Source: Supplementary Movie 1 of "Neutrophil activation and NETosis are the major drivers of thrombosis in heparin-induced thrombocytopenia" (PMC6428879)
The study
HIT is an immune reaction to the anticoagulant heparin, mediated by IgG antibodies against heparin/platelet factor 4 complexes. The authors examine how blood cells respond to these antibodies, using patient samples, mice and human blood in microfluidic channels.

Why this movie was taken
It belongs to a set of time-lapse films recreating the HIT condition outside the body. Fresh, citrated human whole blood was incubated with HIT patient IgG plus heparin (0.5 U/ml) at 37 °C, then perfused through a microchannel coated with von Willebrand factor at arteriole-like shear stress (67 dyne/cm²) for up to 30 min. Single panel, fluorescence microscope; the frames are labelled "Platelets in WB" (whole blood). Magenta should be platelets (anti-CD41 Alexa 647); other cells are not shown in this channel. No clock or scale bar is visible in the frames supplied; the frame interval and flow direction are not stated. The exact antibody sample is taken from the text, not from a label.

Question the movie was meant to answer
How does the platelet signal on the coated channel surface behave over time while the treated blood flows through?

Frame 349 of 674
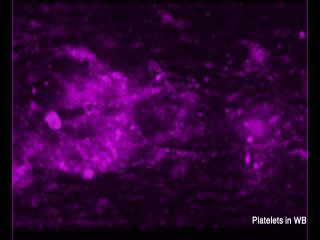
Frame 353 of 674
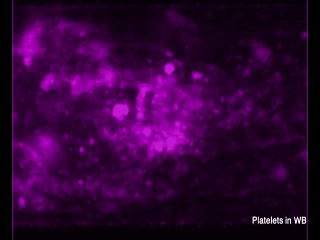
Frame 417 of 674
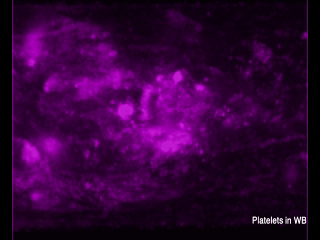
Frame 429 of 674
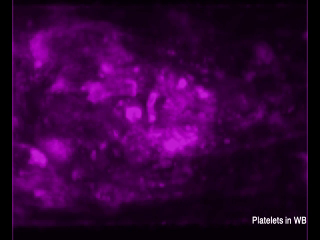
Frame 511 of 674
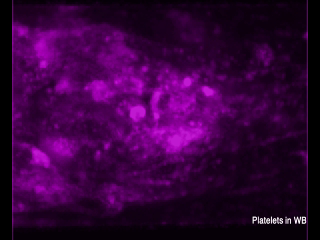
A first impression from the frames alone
Much of the late platelet gain may be deposit sliding in from upstream rather than local recruitment. Seen: the largest increases occur as whole patches at the upstream edge. Hazy patches are present by 353, a wedge brightens and sharpens there by about 404-417, and a folded mass that continues beyond the field is present by 634. Identifiable pieces already in view mostly move downstream, and no obvious wave of single-platelet landing is seen. Inference: the field may show the front of a longer, creeping deposit, so rising coverage would partly measure transport of existing thrombus. This would change how the platelet signal is read as accumulation. Focus changes and recording gaps hide the arrivals themselves.

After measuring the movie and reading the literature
The clot slides downstream while it grows
In this one blood-flow movie the late platelet clot slides downstream as it grows, so part of the late signal is carried in from upstream, but the movie cannot show that this is more than the part added locally.

The tests that would settle this, tiling the channel or switching the platelet label midway, cannot be run on these files, and no normal-IgG flow movie was opened. One measurement also goes against the strong claim: next to the upstream edge (x 32-100), net transport explains only about 9% of the gain in the four creeping late clips.

What is seen is a clot that slides. The movie is spliced, and most brightness steps sit on cuts with changes of focus and exposure; one cut includes a 28-pixel stage shift. Inside uncut clips, 4 of 6 late clips creep right at 4-7 pixels per 100 frames, with 85-99% of bright patches moving that way; two late clips are slow. Across the 511-515 cut, 5 of 6 reliable clot windows move 24-35 pixels while 3 of 3 reliable background windows move 1-2. The larger shift at 349-353, about 66 pixels, rests on weak matches: 5 of 8 windows agree, one passes.

The reader placed the largest gains at the upstream edge. Net gain from 349 to 573 is in fact greatest in the middle third, partly because the core moves there.

Over the wider window, net transport equals 31%, 48%, 69% and 42% of gain in the four creeping clips, 49% summed; only one exceeds half, and it leans on a doubtful term. Three early clips sum to about 1%. Moving material also brightens as it is followed. Following the edge of frame 349 as a material line puts about half the final signal in the zone that entered later. This is an upper bound, since platelets may land there too; and older material did regain coverage between 355 and 521.

The neutrophil movie films one arrival, at 481-487: the upstream mass lunges while the downstream lobe stays nearly still. Creep appears in 13 of 21 tracked clips of Movies 2-4, which may share fields and are not independent.

So import is real and probably a sizeable part of the late gain, but "much of the gain rather than local recruitment" is not shown. What the rest is (capture, thickening or focus) is untested, as is the cause of sliding. The source paper reads coverage as deposition with no movement correction in the parts read; its HIT-versus-normal contrast is not overturned. The nearest paper I opened, PMC9441824, uses the same assay and returned no mention of sliding.

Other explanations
1. Stage drift or re-framing. For: a real 28 px shift at 257-263. Against: passing substrate windows are static within 3 px at 349-353 and 511-515 (6 of 6) while deposit moves at 511-515. 0.04 for the late motion.

2. Focus, exposure or splicing makes the patches. For: steps coincide with cuts; 353 is blurred. Against: in-clip creep survives. 0.05 for the motion; a likely contributor to the size of the gain.

3. Local recruitment or thickening is the larger source. For: 51% of gain in the four creeping clips, 91% near the upstream edge, and nearly all early gain is not net transport; moving material brightens. Against: focus change could give the same residue, and the gaps, where the largest shifts happen, are outside the budget. 0.5.

4. Pre-formed aggregates land at the upstream edge (blood was incubated 1.5 h with antibody and heparin). For: arrivals are patchy. Against: the visible deposit runs on to the edge. Needs a wider field; 0.25 for a substantial share of patches.

5. Stretching or compaction alone. For: velocity varies across the deposit. Against: shifts are large and do not reverse. 0.1.

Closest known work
Nearest opened: PMC9441824 (VITT antibodies, by keyword). Same: VWF channel, similar stains, area coverage. Differs: no passage on sliding, translocation, detachment or upstream transport was returned. Left as new: a measured creep and a rough import budget for one HIT thrombus movie.

Not opened (search listing only): PMC4788635, single platelets translocate on VWF A1; PMC12687593, simulated VWF-platelet aggregates that grow and lift off; PMC8745592, thrombus stability on collagen or plaque; PMC6828708, neutrophils shaping flow for platelet aggregation.

From memory, a lead only: downstream movement of thrombus material is generally known. Eight searches found no import-versus-capture budget for HIT thrombi; that is a limited search.

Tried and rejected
Whole-window phase correlation gave almost zero shift; caption, borders and static substrate probably dominate it. Local block matching recovered the creep seen in the kymograph.
Apparent upstream motion at 257-263 was traced to a stage shift.
Aligning platelet clips with neutrophil and DNA clips to fill the gaps failed: platelet-neutrophil r 0.32-0.70 and platelet-DNA 0.33-0.78, against 0.47-0.69 for a flipped platelet-neutrophil null. A shared field is not established.
Single-platelet landings were not counted: resolution, blur and compression prevent it.
Signal steps across cuts were not used to split import from capture.
The first draft said coverage of the older material does not rise; it does rise from 355 to 521, so that was withdrawn.

